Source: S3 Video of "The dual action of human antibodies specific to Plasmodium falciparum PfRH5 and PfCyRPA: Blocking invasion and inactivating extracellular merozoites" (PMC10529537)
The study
The authors film live blood-stage Plasmodium falciparum (clonal 3D7 parasites) with human red blood cells, in the presence of monoclonal antibodies against two parasite proteins, PfRH5 and PfCyRPA, or a control antibody against Ebola virus (EBL 040). They follow how merozoites, the small parasite forms released when a mature schizont ruptures (egress), behave around red blood cells and afterwards.

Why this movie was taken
It shows one schizont egress in the presence of R5.008, a human IgG1 against PfRH5, at 40 µg/mL. The view is a single greyscale transmitted-light panel, 261 by 261 pixels, with no fluorescent marker described. White and black arrows added by the authors point to selected parasites. Playback is 10x live speed; the paper describes a 20-minute observation period, but the exact length of this clip is not given. No clock or scale bar is visible in the two frames checked, and the frame interval is not stated.

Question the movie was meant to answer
With R5.008 present, how do the released merozoites interact with red blood cells, and what happens over time to merozoites inside and outside those cells?

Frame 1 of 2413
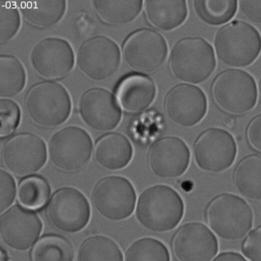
A mature schizont sits among uninfected red cells, apparently on the verge of egress: the clock reads about -3, probably seconds before rupture. Its merozoites are already separate, standing as small refractile bodies around two dark masses of haemozoin, the crystalline waste of digested haemoglobin. One parasite usually gathers its pigment into a single mass, so two may mean a doubly infected cell. The host cell outline is hardly visible, consistent with a host that has lost most of its haemoglobin, but the merozoites remain clustered and none is free.

In normal egress, parasite proteases break down the vacuole and host membranes and merozoites scatter. Each has only minutes to attach to a red cell, deform it, reorient its apical end and enter through a moving junction. PfRH5, carried in a complex with PfCyRPA and PfRipr, binds basigin on the red cell after the deformation step and is needed for entry to proceed. The host then typically shrinks into spiky echinocytosis before recovering.

R5.008 is in the medium and can reach PfRH5 once it is exposed. The experiment asks which of these steps still occur, and what becomes of merozoites inside and outside cells. Most neighbouring red cells are smooth-edged discs, so potential hosts are plentiful. Three features predate egress and should not be read as responses to it: the red cell touching the schizont is already cup-shaped, a cell at the field's edge is already notched and angular, and a separate lump of pigment already lies free a few cell widths away.

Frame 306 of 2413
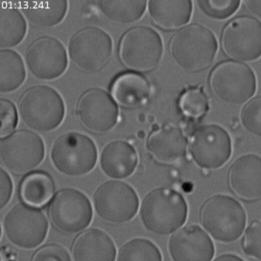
The schizont has ruptured, and within a minute its merozoites have engaged three red cells strongly, with entry likely. By about 9 s they had scattered onto adjacent cells. Their two haemozoin masses drifted apart, each passing over or against a red cell, which fits two parasites in one host but does not prove it. The small dark rounded bodies left at the egress site may be vesiculated host membrane or settled merozoites.

The authors' white arrows pick out merozoites on three hosts, and in their companion movies such arrows mark invasions. The cell beside the egress site, marked from about 15 to 54 s, buckled deeply at 22–35 s, rounded up by 48 s and then became irregular. Another, marked from about 9 to 36 s, was dented by a merozoite held at its margin at 38–49 s; by 1:01–1:03 a bright body lay within its outline, and the cell crumpled into a spiky, shrinking echinocyte. The cup-shaped cell, marked at 34–52 s, folded sharply around a merozoite.

In untreated 3D7, internalisation takes about 10 s and crenation follows some 30–40 s later, whereas strongly inhibitory anti-PfRH5 IgG left deformation intact but gave neither invasion nor echinocytosis (PMC4344246). R5.008 at this dose has therefore probably let some merozoites past the PfRH5–basigin step. Without a label, the view cannot strictly separate a parasite inside from one embedded in the surface.

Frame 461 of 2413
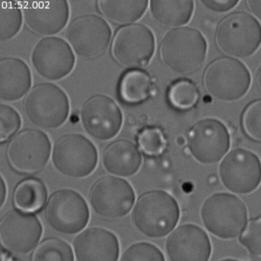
All three arrow-marked hosts have now responded. The cell beside the egress site went from irregular to spiny within about 6–12 s, and by 1:32 it had contracted into a compact, knobbly sphere, which persists. The cup-shaped cell puckered and became angular along one side at about 1:32–1:37, roughly 40 s after its merozoite was marked, then rounded up with a row of fine beads at that edge. Ion and water movement across a perturbed membrane probably drives both contractions. The first echinocyte has stayed small, about a third less wide than before, but lost most of its spikes, so it is rounding up rather than recovering its disc shape.

These delays fit the crenation that follows invasion. They do not prove entry, because merozoites stopped later, at the AMA1–RON2 junction, also trigger echinocytosis (PMC4344246); but they do place these merozoites beyond the step that R5.008 targets.

Other merozoites still touch or overlie neighbouring cells without shrinking them. Some shift across a cell within seconds, fitting loose surface contact, while one holds its place.

The schizont's two pigment masses are both free: one has drifted off the red cell it overlay, and the other floats near the first echinocyte. The separate stationary lump was there before egress and does not belong to this parasite.

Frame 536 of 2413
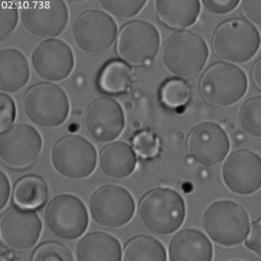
The merozoites have split into a mobile majority and a few that stay put. One keeps almost the same place on the red cell beyond the spiny echinocyte, which fits firm attachment or a newly internalised parasite, although that host remains smooth and unshrunken. Of two overlying another cell, only one is still there by about 2:02, and it wanders within the outline, as a loosely held merozoite would. Others leave one cell and appear over another within seconds, so many still touch cells without committing to them.

The second echinocyte keeps its spikes throughout, and the older one remains a small sphere, so neither host is recovering yet. The third contracted cell, the one that was cup-shaped before egress, loses the bright merozoite at its edge but keeps a row of fine beads there, perhaps spicules or shed membrane. Its other side is smooth, so its crenation is milder than that of the other two.

A free haemozoin mass drifts against the older echinocyte by about 2:07 and shifts round its rim, probably by passive contact.

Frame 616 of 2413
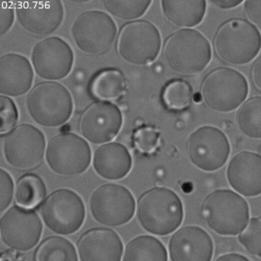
Merozoite contact is still mostly reversible, and no further red cell buckles or shrinks in these 20 s. The cell between the two contracted hosts nearest it carries one bright body, then two, which slip to its margin, reappear over its face, and leave one near the centre by 2:31. A visitor to the smaller cell beside the spiny echinocyte is gone within seconds. Such turnover fits Brownian drift or loose adhesion; merozoites blocked at PfRH5–basigin would be expected to detach, but spent or simply unattached ones would look the same.

The body over the cell beyond the spiny echinocyte now wanders across the centre, weakening the case for firm attachment there. Another, off-centre in the smooth cell near the stationary haemozoin, holds its place while a companion comes and goes, making it the better candidate for a fixed or internalised parasite.

The contracted hosts show no recovery, and the spiny one keeps discrete projections. Haemozoin leaves and revisits the older echinocyte's rim, supporting passive contact.

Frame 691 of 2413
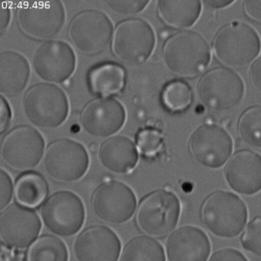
A merozoite has triggered a new, strong deformation almost three minutes after egress, so R5.008 has not stopped this late interaction with a red cell. In the cell beside the stationary haemozoin, the bright body moved from near the margin toward the centre by about 2:43-2:47 while the host stayed smooth. By 2:49 the membrane had folded into sharp creases radiating from about that point. Such puckering probably reflects parasite ligands and actomyosin pulling the membrane around the merozoite, a step that in other work precedes PfRH5-basigin binding (PMC4344246). Entry is not shown, and the earlier suggestion that this parasite was fixed or internalised now looks less likely than a surface merozoite that had not yet engaged.

A quieter contact may matter as much. On the red cell above the third contracted cell, a merozoite keeps one place on the rim from about 2:32 and by 2:42-2:49 sits slightly inside the outline in a small notch. Such a fixed position is unlike the wandering visitors and could be an invasion in progress, although the host is not otherwise deformed.

Elsewhere, contacts remain transient, and the merozoite between the contracted hosts still wanders. The third contracted cell turns angular by 2:47, its bead row less distinct, through reshaping or rotation. The spiny echinocyte shows no recovery.

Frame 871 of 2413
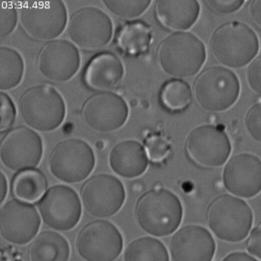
Two late interactions now take different courses. In the cell beside the stationary haemozoin, the creases shrank to a small central fold by 2:57 and were gone by 3:04, so the deformation lasted only seconds. From 3:12 a bright body keeps nearly the same off-centre place in this smooth, unshrunken host. It could be a firmly attached or newly internalised merozoite, but relaxation without echinocytosis so far would also fit entry stalled by R5.008.

The red cell above the third contracted cell has instead become an echinocyte, and a late entry may be the cause. The merozoite fixed in its rim dimmed by about 2:52 to a small dark-edged body just inside the outline and was hard to see by 2:56, much as a merozoite loses brightness on entering a cell in the control movie. The host was slightly angular at 3:19, crumpled by 3:27 and spiny by 3:34, a delay close to the 31–38 s average reported after internalisation (PMC4344246). Other bright merozoites crossed the same cell meanwhile, so the link is probable rather than certain.

The third contracted cell has lost its angles and beads and rounded out, about two minutes after it crenated, probably early recovery. A bright body stays over it. The older echinocytes show no recovery, while the merozoite between them and that cell has left.

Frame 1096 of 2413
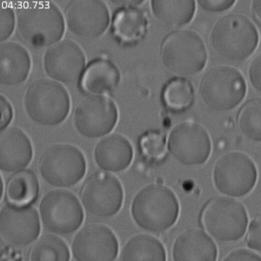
The merozoite in the cell beside the stationary haemozoin has let go of its host. It stayed off-centre until about 3:53, reached the margin by 4:02, sat just outside by 4:12 and was gone by 4:22, leaving a smooth, full-sized red cell. I had suggested it might be internalised; departure now favours a surface parasite. If it is the one that creased this cell, it deformed the host but did not enter. That outcome fits interference with PfRH5 by R5.008, though fading invasive capacity could contribute.

The body over the third contracted cell also disappears between 4:02 and 4:12, so it was probably a passing visitor. This says little about the merozoite marked on that cell in the first minute, because a parasite inside a red cell loses its brightness. Other merozoites keep switching cells without shrinking them. At 4:30 one lies between that contracted cell and the cell below, where a short streak may mark a fold or second parasite.

The spiny hosts remain contracted, including the late echinocyte; the one beside the egress site shows less distinct spikes by 4:30, perhaps early rounding. Haemozoin crosses over a red cell and drifts off, again passively.

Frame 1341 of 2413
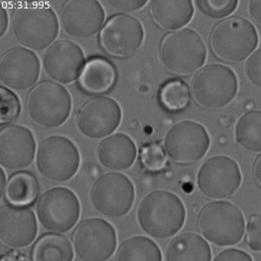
The late echinocyte above the third contracted cell is recovering, about two minutes after it first crumpled. Its spikes broadened into blunt bumps by 5:01-5:12, only slight angles remained at 5:22, and by 5:32 it was a nearly smooth, much wider cell. The host has probably restored its volume and membrane curvature as the ion imbalance eased. One bright body remains off-centre over it: perhaps an internalised merozoite, perhaps a surface one, and some earlier bright spots were probably spicules seen end-on. Reversible crenation is what usually follows invasion, but recovery alone does not prove entry past R5.008.

The third contracted cell has also stayed smooth, without beads or angles, and shows a domed or cup-like outline like the one it had before egress, only a little smaller. Its crenation has therefore resolved too. A merozoite over it at 4:50 soon leaves.

The first two echinocytes do not follow. The one beside the egress site is clearly spiny through 5:22, so my suggestion of early rounding was premature, and the oldest remains a small sphere.

Other contacts stay reversible: bright bodies cross the cell between the two nearest contracted hosts without deforming its outline, though faint streaks show over it at about 5:22.

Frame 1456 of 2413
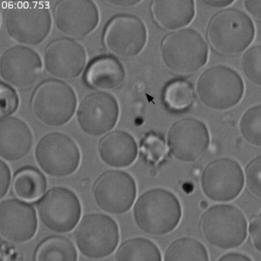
An unattached parasite marked by a black arrow may now be starting to lose its compact merozoite form. It lies between the third contracted cell and the older echinocyte, appearing as a small dark oval, then as a pale, irregular patch by 5:47-6:01. In the companion movies the authors use black arrows for extracellular merozoites differentiating into pseudo-rings, beginning about 3–5 min after egress, so the timing fits. Focus or spinning could explain part of the change at this stage. A second small cluster of granules appears beside the drifting haemozoin at about 5:43-5:51 and may be another such parasite.

The cell below the third contracted host contains or carries a changing streak: curled at 5:37, elongated at 5:51-5:56, more compact at 6:01. Its host stays smooth and full-sized. An internalised parasite becoming amoeboid is possible, but a surface merozoite with a membrane fold would look similar.

The late echinocyte stays recovered. Its bright body fades by 6:01, leaving faint flecks near one margin; a parasite flattening inside the cell would fade this way, so entry remains possible. The third contracted cell becomes more cup-like from 5:51, near its pre-egress shape, while the spiny echinocyte persists. Bright merozoites still move between cell margins; one sits at a slight notch in a neighbouring rim at 6:01.

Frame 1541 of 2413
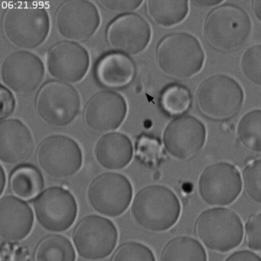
The best candidate for an internalised parasite in a smooth host has lost its clear outline. In the cell below the third contracted host, the compact body looks ring-like at 6:04, breaks into a few bright patches by 6:08, becomes faint by 6:12-6:14 and is no longer visible by 6:22, while the host stays smooth. A young parasite flattening into a thin, amoeboid ring could fade this way because it has little contrast without a label, but focus or loss from the surface would fit too. Entry there remains possible, not shown.

The marked free body is again a small dark oval by 6:08 and persists to 6:22, touching the third contracted cell at 6:14 without staying. A return to a compact outline argues against lysis. It would fit an unentered merozoite spinning as it begins to change, which the authors describe in a companion movie with a PfCyRPA antibody, or simple changes of focus.

The third contracted cell goes from cup-like to rounder, probably by turning, and stays smooth; the spiny echinocyte persists. The notched neighbour has smoothed out, so that contact was brief, and bright merozoites still appear over undeformed cells.

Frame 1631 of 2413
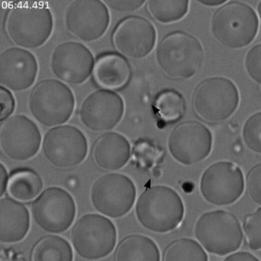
The marked free parasite is becoming less regular. It alternates between a dark oval (6:22, 6:33) and a faint, irregular patch (6:29), resolves into two or three small granules at about 6:37-6:42, and at 6:44 shows mainly one bright spot. Such flickering fits a merozoite spinning or changing shape outside a host, the start of the pseudo-ring change that the authors' black arrows mark in companion movies. Lysis or focus cannot be excluded at this size. A second body, newly marked beneath the spiny echinocyte, is rounded and stays close to it; by the same convention it is probably another unentered merozoite, although a shed vesicle would look similar.

The red cell above the older echinocyte has probably met a merozoite: smooth at first, it develops a slight notch by 6:33, then a small central ring-like mark with a blurred, uneven outline from 6:37 to 6:44. Local membrane folding would fit, as would tilting; entry past R5.008 is not shown.

Beside the stationary haemozoin, a merozoite wanders over its host and reaches the rim without deforming it. The body lost from the cell below the third contracted host has not clearly returned. The first two echinocytes remain contracted.

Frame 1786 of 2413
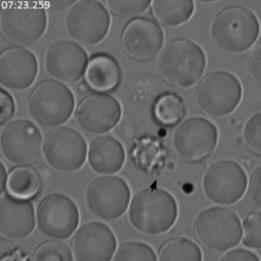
The free parasite between the third contracted cell and the older echinocyte is losing its compact form. It is a bright spot at 6:44, elongated or paired at 6:50-6:56, and from 7:04 a loose group of granules that is wider and fainter by 7:23. This progression weakens focus or spinning as the only explanation. An unentered merozoite spreading into an irregular, amoeboid pseudo-ring is the likeliest reading: with another PfRH5 antibody, R5.004, extracellular parasites in the companion movie spread into similar irregular patches. Lysis or dispersing vesicles would look much alike without a label. The body marked beneath the spiny echinocyte stays close by, with a fainter granule at the arrow by about 7:22.

No new invasion is in view. On the cell below the stationary haemozoin, a merozoite sits near the centre from 6:50 to 7:04, shifts to the rim by 7:10 and back over the face, leaving faint streaks at 7:23, perhaps a shallow fold. The cell above the older echinocyte stays slightly angular, without spikes. The recovered late echinocyte again shows a small bright mark, so an internal parasite remains possible there. The older echinocytes have not recovered.

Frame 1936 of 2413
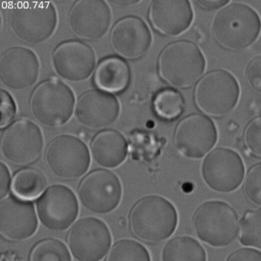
The free parasite between the third contracted cell and the older echinocyte stays dispersed, a faint, shifting cluster of granules at every moment from 7:23 to 8:00. With no return to a compact merozoite, lasting spreading into a pseudo-ring, or breakdown, is now likelier than spinning. Beneath the spiny echinocyte, a looser granular cluster appears by 7:48 and persists, separate from a rounded body near that cell's rim. This is where the authors' second arrow pointed, so a second unentered merozoite is probably changing the same way, although membrane shed by the host would look similar.

Merozoites that remain compact still touch red cells without committing. The suspected fold below the stationary haemozoin disappears by 7:41, and bright bodies then move along and over the neighbouring cell, with one near its centre at 8:00 but no buckling. R5.008 block and declining invasive capacity would both fit.

The cell below the third contracted host shows a faint speck near its margin, intermittently from 7:29. A thin internal parasite remains possible. The spiny echinocyte looks wider by 7:42 and lumpier by 8:00, with several spikes now lying over its face, which may be the start of slow recovery, though rotation contributes.

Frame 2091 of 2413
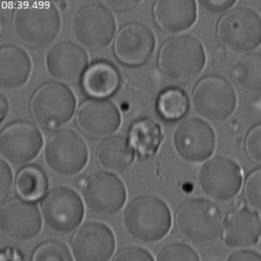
The unentered parasite between the third contracted cell and the older echinocyte remains a faint, shifting group of granules and never regains a compact outline, which keeps a lasting change, pseudo-ring formation or breakdown, likelier than spinning. The cluster beneath the spiny echinocyte also persists, probably a second parasite, perhaps shed membrane.

Compact merozoites still make reversible contacts. One stays near the centre of its host to 8:13, leaves that position by 8:19, and bright bodies then turn up over several other cells by 8:39, all still smooth.

The crenated red cell at the field's edge has drifted further into view and shows its scalloped outline by 8:39. Its visible edge was already notched and angular before egress, so this is not evidence of a late merozoite response.

The spiny echinocyte is slowly recovering. It still has distinct spikes at 8:26-8:39, but the cell is wider than in its contracted phase and one side of its rim is flatter, so volume is probably returning before the membrane has fully smoothed. The recovered late echinocyte carries a small bright mark with an irregular central shadow, still compatible with an internal parasite.

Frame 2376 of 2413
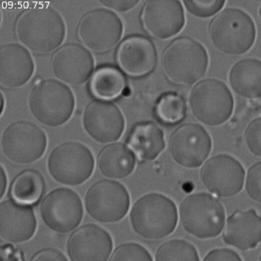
The echinocyte beside the egress site continues to recover, seven to eight minutes after it contracted. Its spikes are still numerous on one side to about 9:03, then give way to fewer, broader lobes by 9:27, and by 9:51 it is angular, close to its original width and smoother over one side. Partial restoration of ion balance and volume would explain this; echinocytosis after normal invasion usually lasts 5–10 minutes (PMC4344246). A dark-centred mark keeps roughly the same place in this cell through the interval and could be an internal parasite or a surface dimple.

The older contracted sphere keeps its small size but regains small knobs around its rim from 9:03, clearest at 9:39. A spheroechinocyte can pass back through a spiny stage as it recovers, but renewed crenation would look similar. Failure to regain size also recalls the long-lasting echinocytes seen when entry is blocked at the AMA1–RON2 junction (PMC4344246), so this host may not hold a living parasite. The third contracted cell stays smooth.

Compact merozoites still appear over, and leave, smooth cells beside the spiny host, without visible entry. Of the unentered parasites, the granules near the third contracted cell have faded almost from view, consistent with breakdown, thinning or drifting out of focus, while the cluster beneath the spiny host persists.

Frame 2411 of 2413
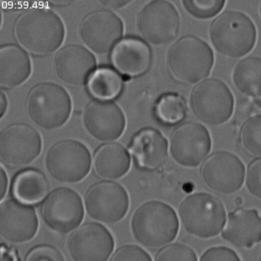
The echinocyte beside the egress site continues to reshape: one side, lobed and angular at 9:51, is rounder by 9:58–9:59, while coarse folds remain on the other. This supports slow recovery of volume and curvature, though a turn of the cell could add to it. The older contracted sphere stays small and knobbly, and the third contracted cell stays smooth.

Some merozoites remain compact but uncommitted almost ten minutes after egress. One slips off the small cell beside the spiny host by about 9:54, and a bright body appears in open medium at 9:57. Another passes from a cell's margin onto its face without deforming it.

Faint granules reappear near the third contracted cell at 9:58–9:59, so their earlier fading was at least partly focus, and the dispersed parasite has persisted rather than vanished.

Overall, R5.008 at this dose left attachment, deformation and echinocytosis intact. Three hosts marked in the first minute and one later host all crenated after merozoites pressed into them, so several entries are likely, though this unlabelled view cannot confirm a parasite inside any one cell. The small mark in the recovered late echinocyte and the dark-centred mark in the spiny host are the best remaining candidates. Outside cells, two marked merozoites turned irregular, probably into pseudo-rings.

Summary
A mature *P. falciparum* schizont, still clustered at -3 s, released merozoites that reached neighbouring red cells by about 9 s. In normal invasion a merozoite attaches, deforms the host, engages basigin through PfRH5 and enters, and the host often crenates transiently. With R5.008 present, this sequence still ran on several cells. Within the first minute the authors' white arrows mark merozoites on three hosts, all of which folded or dented around them: one crumpled into an echinocyte at about 1:02, the cell beside the egress site was spiny by 1:22, and a cup-shaped cell puckered at 1:32–1:37. These delays match those after normal invasion, so entry is likely, though not provable here.

From about 2 min most contacts were reversible. A merozoite still creased one cell at 2:49, which relaxed by 3:04. Another held one place on a rim from 2:32 and dimmed just inside it by 2:56; that host crumpled at 3:19–3:34 and smoothed by 5:32. The cup-shaped host lost its crenation by about 3:20, the cell beside the egress site widened and partly smoothed from about 7:40, and the oldest echinocyte stayed a small sphere. Meanwhile two free bodies marked by black arrows became loose, irregular groups of granules (one from 7:04, one by 7:48). Other merozoites stayed compact to the end.

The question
The movie answers most of it. Merozoites attached to and deformed red cells (frames 131, 211, 691), and four hosts crenated afterwards (261, 341, 396, 841), so R5.008 at 40 µg/mL did not abolish these interactions. In other work, strongly inhibitory anti-PfRH5 IgG gave no echinocytosis or invasion (PMC4344246), so some merozoites here probably escaped the block. In the companion movies white arrows mark invasions, which supports entry in the three marked hosts. Echinocytosis alone is not proof, because merozoites blocked at the AMA1–RON2 junction also cause it (PMC4344246). Inside cells, ring development is not clear: only faint marks in two hosts are candidates. Many other contacts ended in detachment (616, 1096, 2411). Outside cells, the marked merozoites turned irregular and spread (1381, 1601, 1786, 1921), as in the companion movie with the PfRH5 antibody R5.004, where the authors call them pseudo-rings. One egress cannot show how far R5.008 lowered the invasion rate.

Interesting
1. Merozoites that failed to enter may begin ring-like development outside a host. The marked bodies stayed irregular for minutes, which could mean entry is not required for the shape change. I am fairly sure of the change and less sure that the parasites were alive. Labelled parasite membrane and cytosol, a viability dye and a ring-stage marker would separate development from lysis or shed vesicles.

2. Strong host responses began nearly three minutes or more after egress (2:49, 3:19), one probably from a late entry. Some merozoites may keep their motor and secretory activity while repeatedly failing to commit. The timing is clear, but the link to one merozoite is only probable. Tracking labelled merozoites with calcium imaging, with control antibody and a range of R5.008 doses, would test this.

3. Hosts recovered very differently: two lost their crenation in about two minutes, one widened only after six or more, and one stayed a small sphere for nine. Severity may reflect how many merozoites pressed into each cell, or whether entry was completed, since failed junctions leave long-lasting echinocytes. The difference is clear and the cause is a guess. Counting contacts while measuring host calcium and volume, with a parasite label to score entry, would test it.

